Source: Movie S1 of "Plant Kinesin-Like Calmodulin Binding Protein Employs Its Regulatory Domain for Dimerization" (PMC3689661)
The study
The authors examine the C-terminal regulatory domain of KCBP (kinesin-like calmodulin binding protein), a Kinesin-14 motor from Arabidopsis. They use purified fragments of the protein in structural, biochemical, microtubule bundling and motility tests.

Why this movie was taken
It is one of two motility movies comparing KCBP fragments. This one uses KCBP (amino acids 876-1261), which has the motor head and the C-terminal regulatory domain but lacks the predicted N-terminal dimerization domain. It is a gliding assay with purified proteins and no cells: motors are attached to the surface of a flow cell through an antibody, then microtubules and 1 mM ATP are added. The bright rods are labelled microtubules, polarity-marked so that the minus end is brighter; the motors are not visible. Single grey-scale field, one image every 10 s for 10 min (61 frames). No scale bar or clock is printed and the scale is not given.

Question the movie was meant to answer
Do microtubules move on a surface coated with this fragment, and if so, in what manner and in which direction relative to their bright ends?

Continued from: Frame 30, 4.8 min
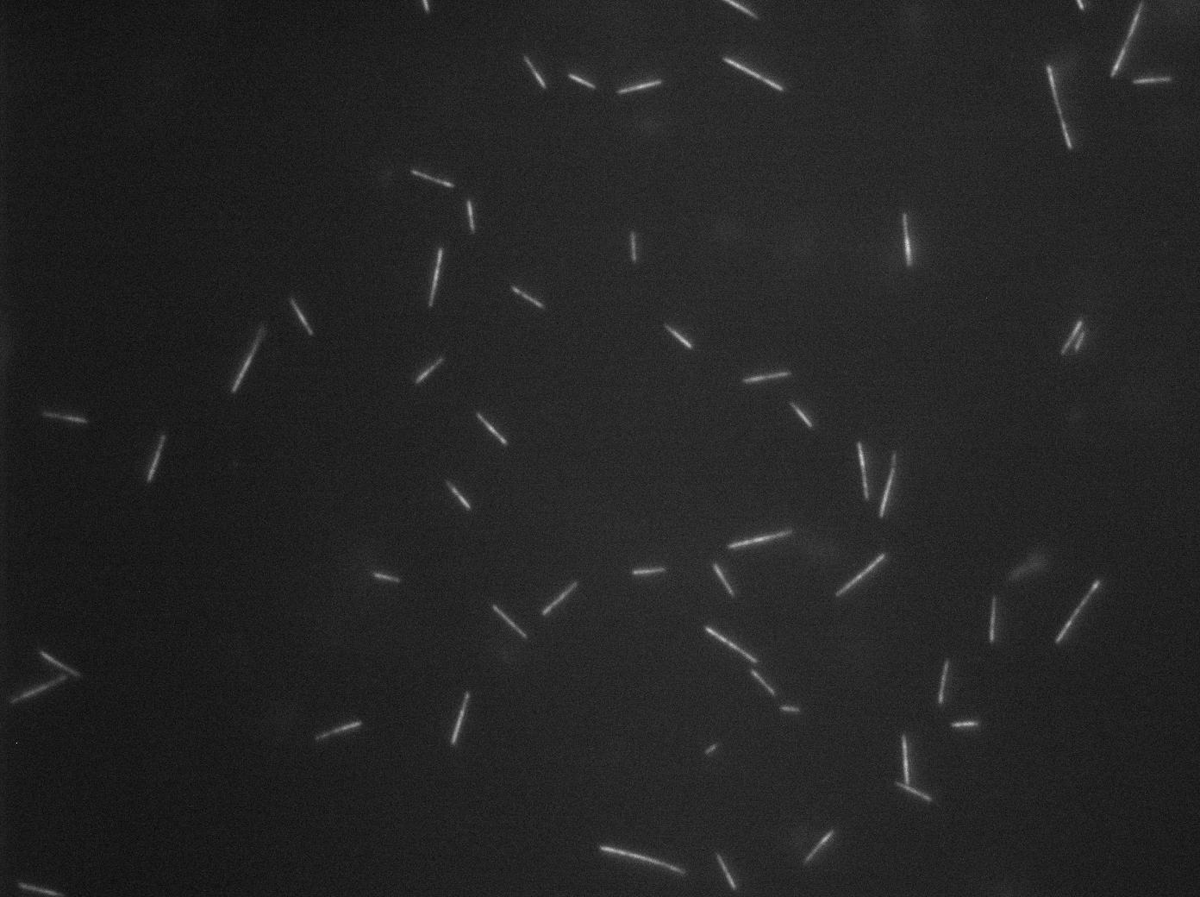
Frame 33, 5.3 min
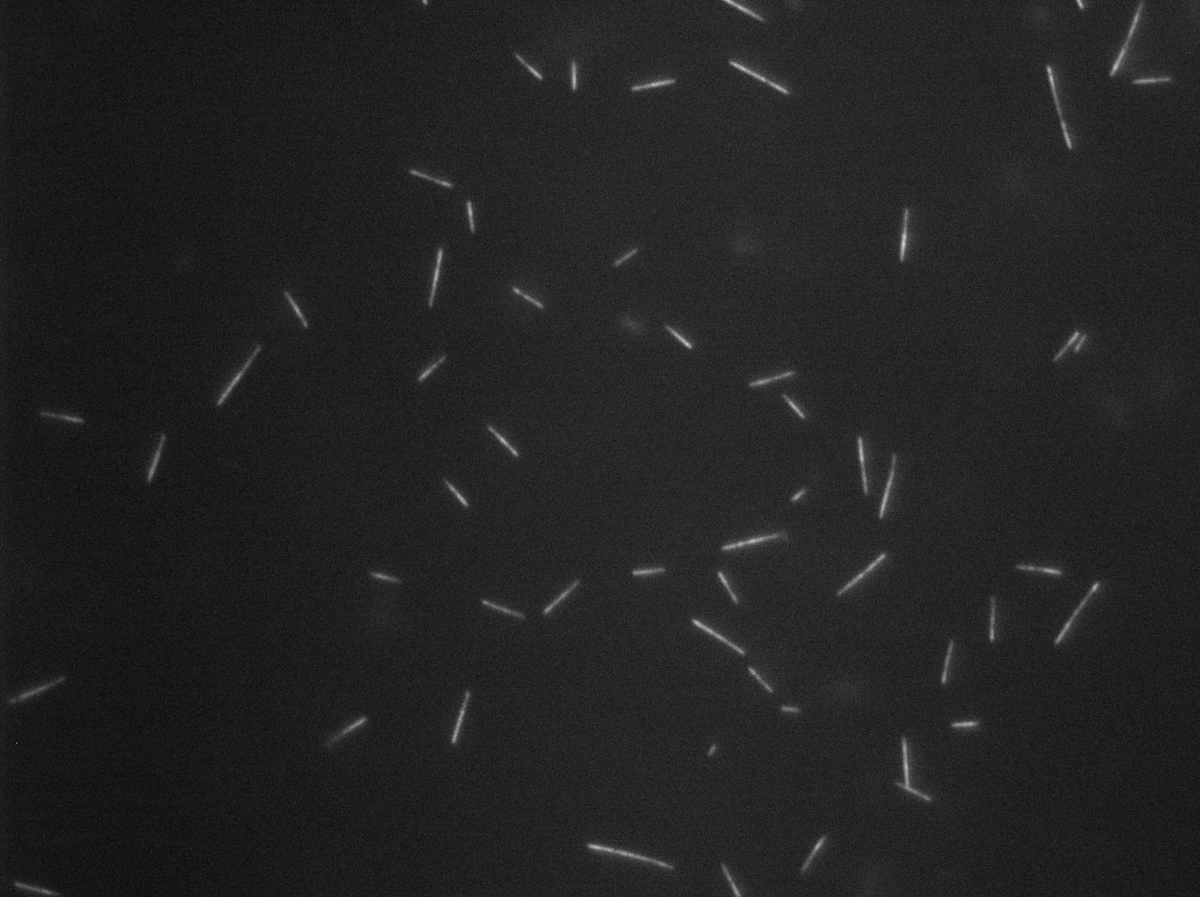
Binding and release come closer to balance in this half minute, while attached microtubules still make brief, uncoordinated slips. The blurred microtubule at the right lands by 5.0 min and lies sharp, and a tiny one settles below the V. One of the two lower-left neighbours detaches, and two other tiny fragments each bind for a single frame, so short filaments remain poorly held.

One short top filament shifts one way, then jumps back past its start, which favours diffusion. The centre-left filament advances about a third of its length at 5.0-5.2 min and then stalls; a lower-right one jumps nearly half its length only in the last 10 s. Several others mainly turn, including a top one that swings upright, so they probably have few tethers.

The touching lower-right pair keeps its crossing angle, and the far-right filament slides past its tiny neighbour, which argues against firm cross-linking there.

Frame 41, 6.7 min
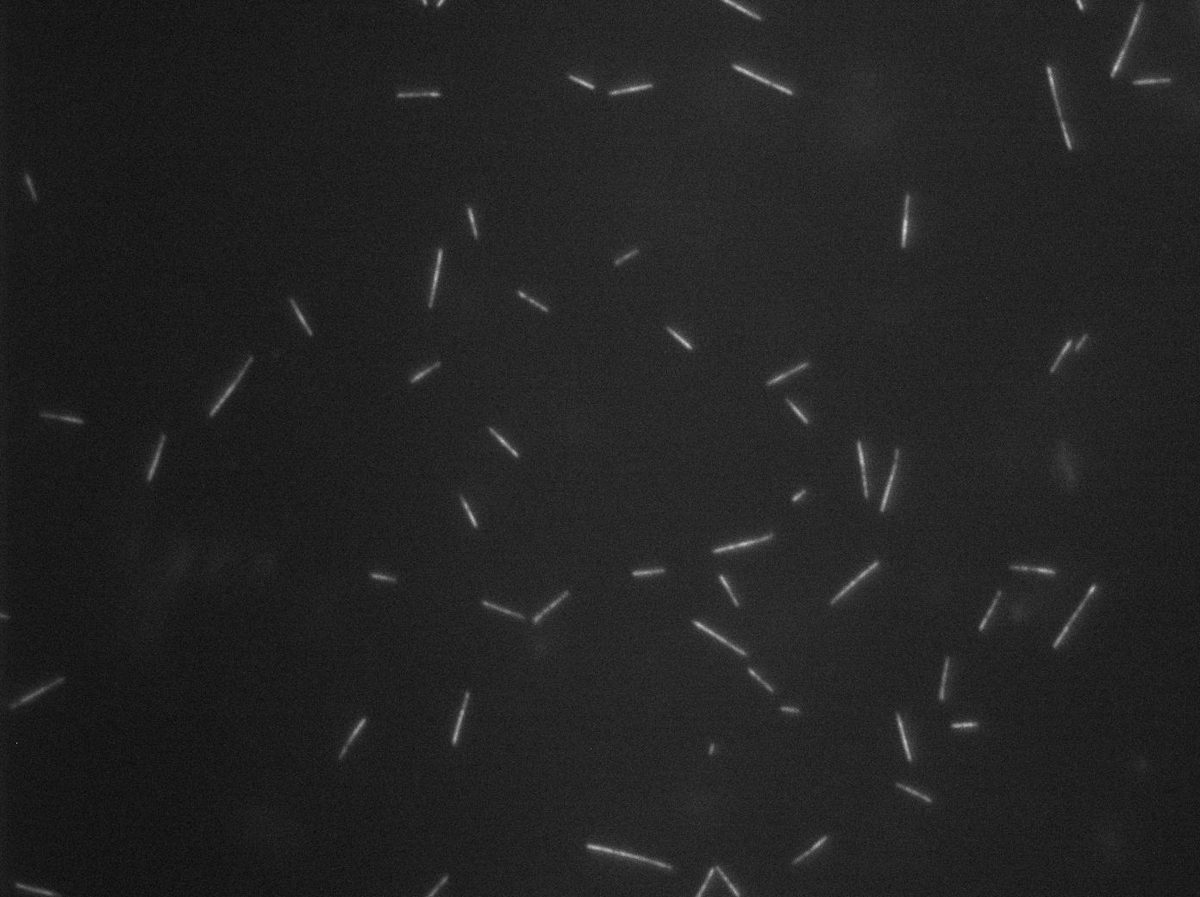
The surface-bound heads still grip too weakly for sustained gliding, and the clearest events are two full reversals. The below-centre filament slides over a quarter of its length by 5.8 min, lying beside its smaller neighbour's end. It stays there about 40 s, then slides back to its start by 6.7 min. The long top filament slides nearly a third of its length by 6.2 min and is also back by 6.7 min. This favours diffusion with pauses, perhaps while more heads bind, over directed stepping. The long left-hand filament and the bright upright one at right each shift early, then stall.

Contacts remain reversible too. The crossing lower-right pair separates by 6.0 min and the upright member then tilts, while the far-right filament slides further past its tiny partner. These separations argue against stable cross-linking by stray motors.

An established upper-left filament and one of the top pair detach by 5.8 min, and a newcomer left of centre appears only at 5.5 min. About six others appear, three of them cut off by the field edge, so those may have slid in rather than landed.

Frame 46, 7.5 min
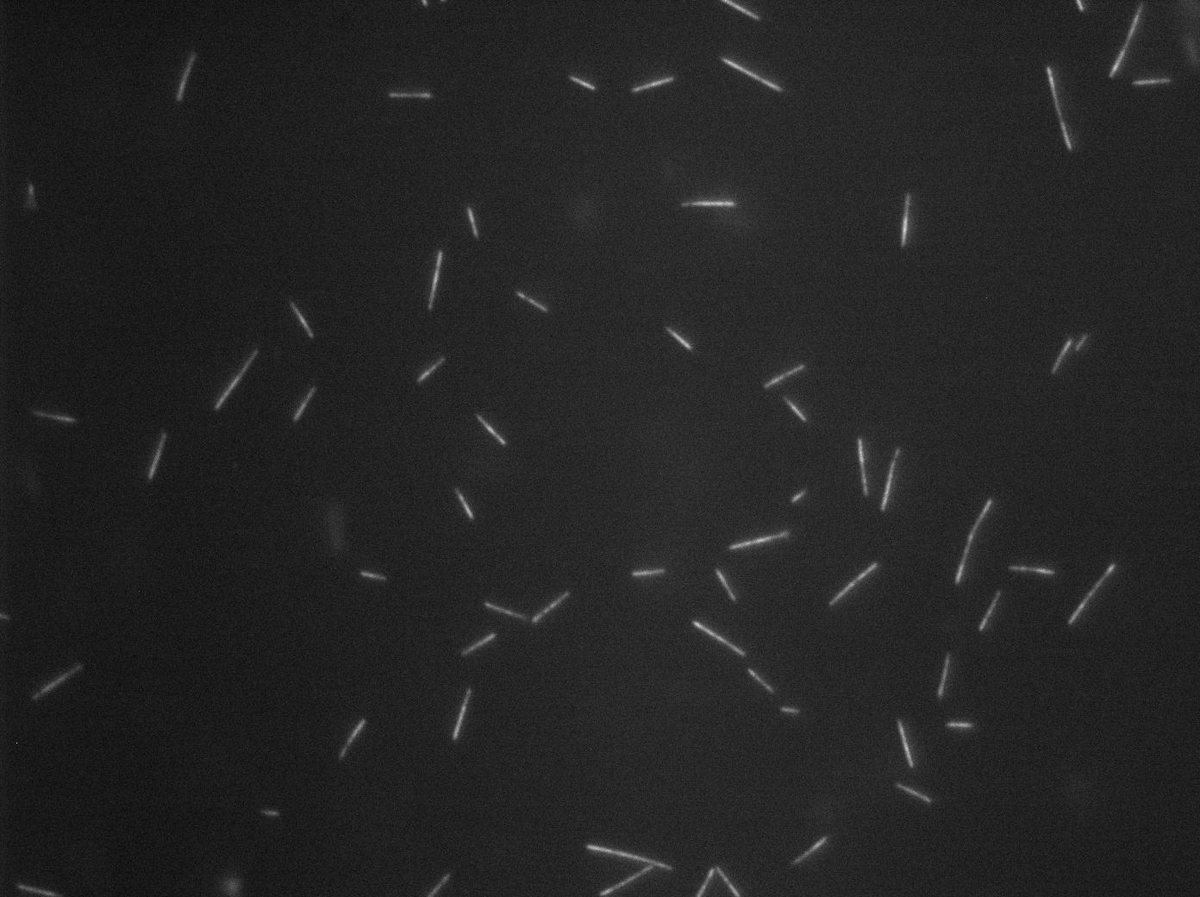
The motor layer keeps trapping microtubules, while those already held still shuttle rather than glide together. The bright upright filament at right slides about a quarter of its length by 6.8 min and is back at its start by 7.2 min, going out with its brighter end leading and returning with it trailing. The lower-left one advances until 7.2 min, then partly slips back. These reversals again fit diffusion on weakly bound heads. A short top filament shifts nearly half its length in uneven, one-way steps, and the long far-right one nets about 30% despite a backward slip. Weak motor bias remains possible there, but neither polarity can be read.

About seven microtubules appear. A long one at right, blurred at 7.2 min, is sharp but bent at 7.3 min and stays bent, probably because several heads pinned it before it could straighten. Another blurred one touches the far-right pair at 6.8 min and is gone 10 s later. Two small filaments detach, and the upper-left one blurs at one end, as if loosely tethered. A newcomer touches the longest filament without aligning.

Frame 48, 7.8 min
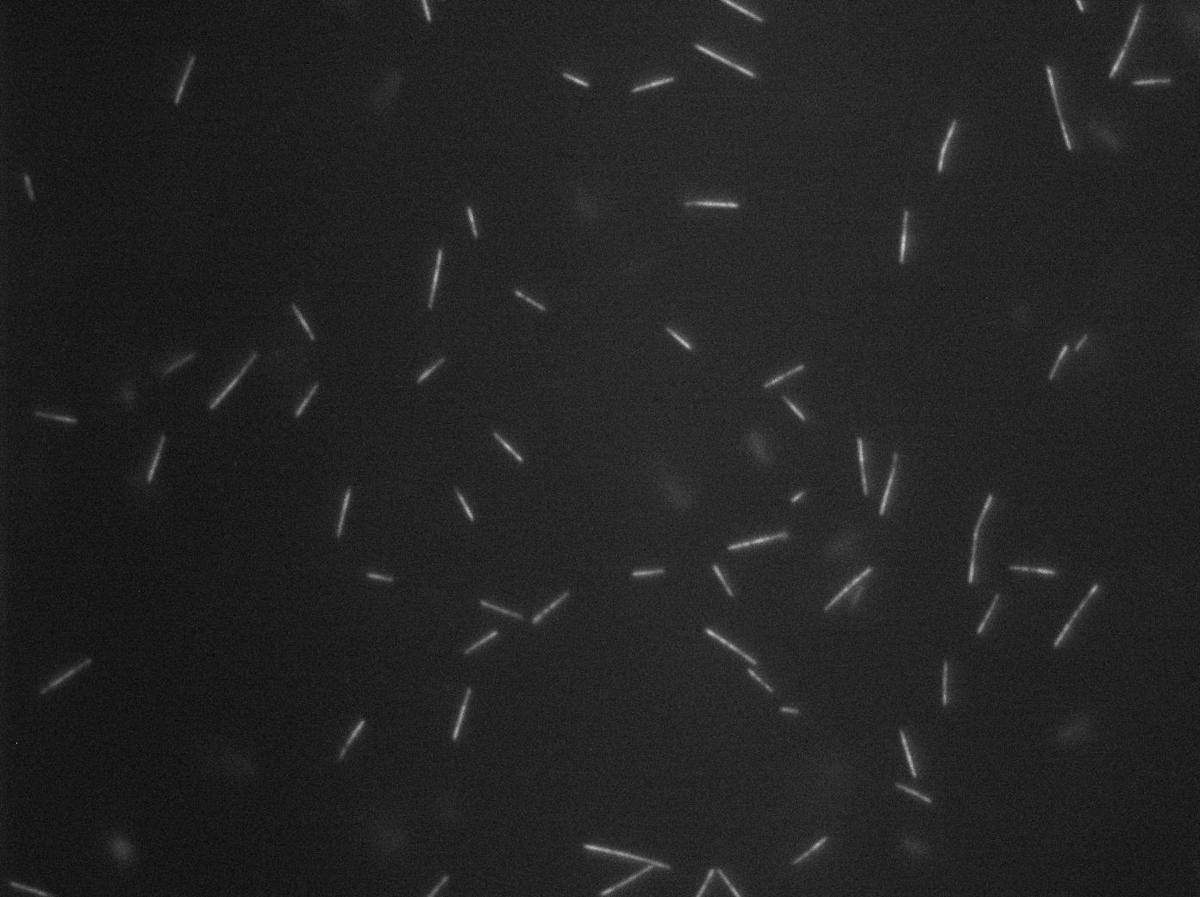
The heads keep exchanging microtubules with the solution, and attached ones still move independently. A blurred microtubule at left is replaced by a sharp upright one at 7.7 min, so it probably landed, and another appears at upper right, sharp but slightly bent. The upper-left filament's blurred end sharpens, probably as more heads grip it. Three short or mid-length filaments are lost in the first 10 s; a blur stays near one former site, as if it has lifted into solution.

The long top filament and a short one left of centre move one way in both intervals, by about 40% and 50% of their lengths. Motor drive could do this, but 20 s is too short to exclude diffusion. The bright upright filament and the long far-right one instead jump and then stall. The upright one repeats its earlier hop to the same place, again with its clearly brighter end leading. That is opposite to minus-end-directed drive, and the repeat of a hop it had already reversed points to shuttling between two resting positions. The below-centre filament repeats its excursion toward its neighbour, mostly in the last 10 s.

The bent filament's lower arm swings and sharpens the bend, so its shape is not fixed, as expected if heads hold mainly its upper part.

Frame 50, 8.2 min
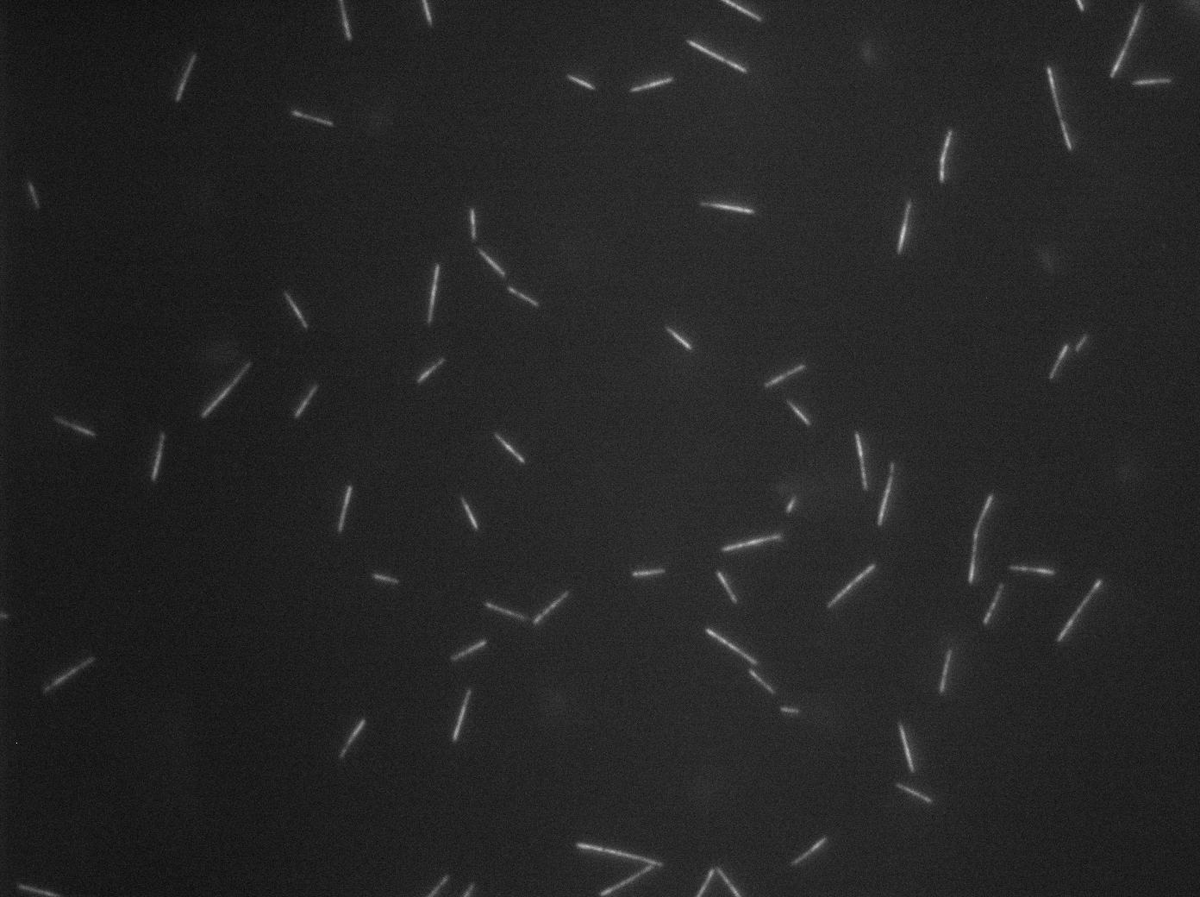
The surface-held heads still work as weak, independent grips. A short filament in the centre-left slides about a quarter of its length and is back 10 s later, while the long one right of centre and the bright upright one each give back part of a similar excursion. These reversals again favour diffusion. A left-hand filament moves one way in both intervals, by nearly half its length, but turns as it goes; the horizontal one in the upper middle nets over a quarter. Both move with their brighter ends leading, the opposite of what minus-end-directed stepping would give, so these runs are more likely thermal slips than drive.

Capture continues: one microtubule settles at upper left by 8.0 min, and another lands between two short neighbours by 8.2 min. The three lie nearly end to end without overlapping, so this is not bundling. A filament entering across the top edge slid in rather than landed.

The bent filament now holds its shape and position, so more heads have probably pinned its lower arm.

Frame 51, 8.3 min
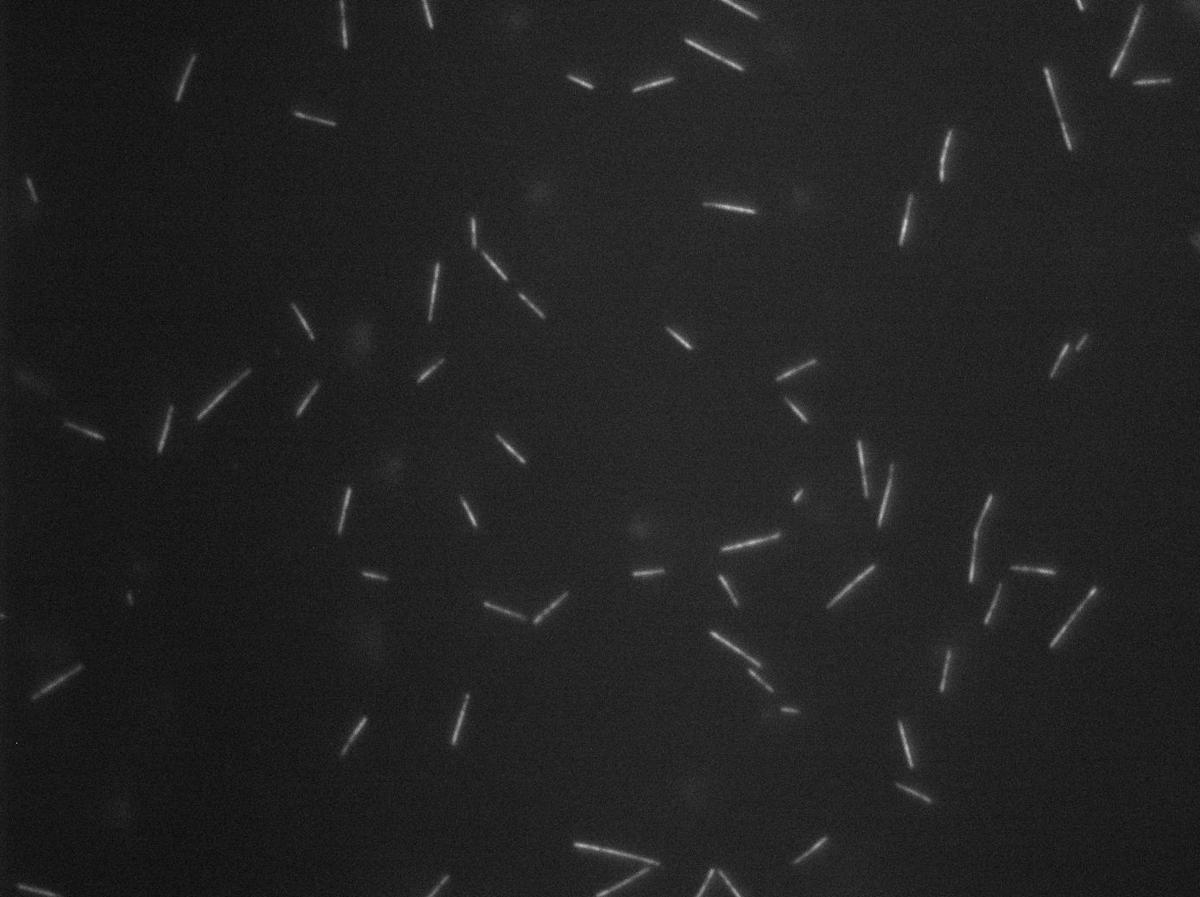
The surface-held heads again let neighbouring microtubules slip independently. The largest move is by the upright left-hand filament, which slides about half its length along its own axis in 10 s after resting in one place. An oblique neighbour and the lower-left filament shift only about a fifth of theirs, in other directions, while the long oblique filament beside them hardly slides, so neither flow nor stage drift can be carrying them. Because the motors lie in no fixed orientation, each filament's polarity, not the surface, would set its direction, so divergent motion also fits active gliding. The upright filament moves with its brighter end trailing, as minus-end-directed motors would produce, but the oblique neighbour moves with its brighter end leading. One sudden slip of the expected polarity therefore keeps motor drive possible without separating it from diffusion or from the release of a stuck attachment.

In the end-to-end trio, the lowest filament turns and moves away from the middle one, confirming that they are not joined. The bent filament stays put, still apparently pinned. A tiny fragment appears at lower left, probably newly captured, while a short tip at the bottom edge disappears, by sliding out or detaching.

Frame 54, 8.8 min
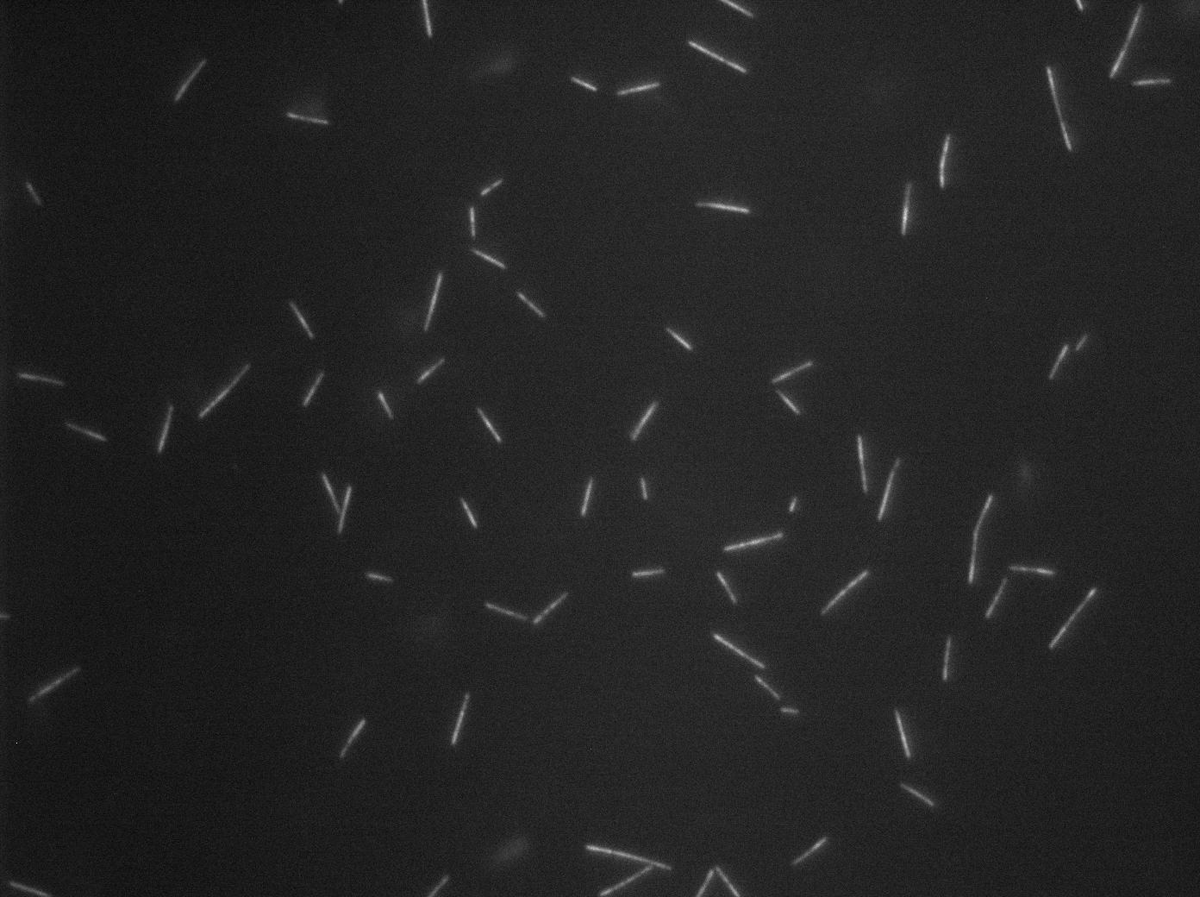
The motor layer captures microtubules in a fresh burst, while attached ones still mix one-way and reversing slides. Seven appear and stay in 30 s. At far left a blur becomes a sharp filament by 8.5 min, a clear landing, and four others appear together at 8.7 min. The tiny lower-left fragment is lost, so capture remains reversible.

The best candidate for drive is an upright filament at the upper-left edge, which slides out of the field in three similar steps; its far end is unseen, so its polarity is unknown. A central-left filament also moves one way, by about three-quarters of its length, but unevenly and while turning. In contrast, a lower-right filament slides out by about a quarter and back, and an upright one nearby reverses too, as expected for diffusion. Weak motor bias on some filaments remains possible.

One left-hand newcomer slides until its tip meets an upright neighbour, and another lands beside the former trio. Neither aligns, so contact alone does not produce bundling.

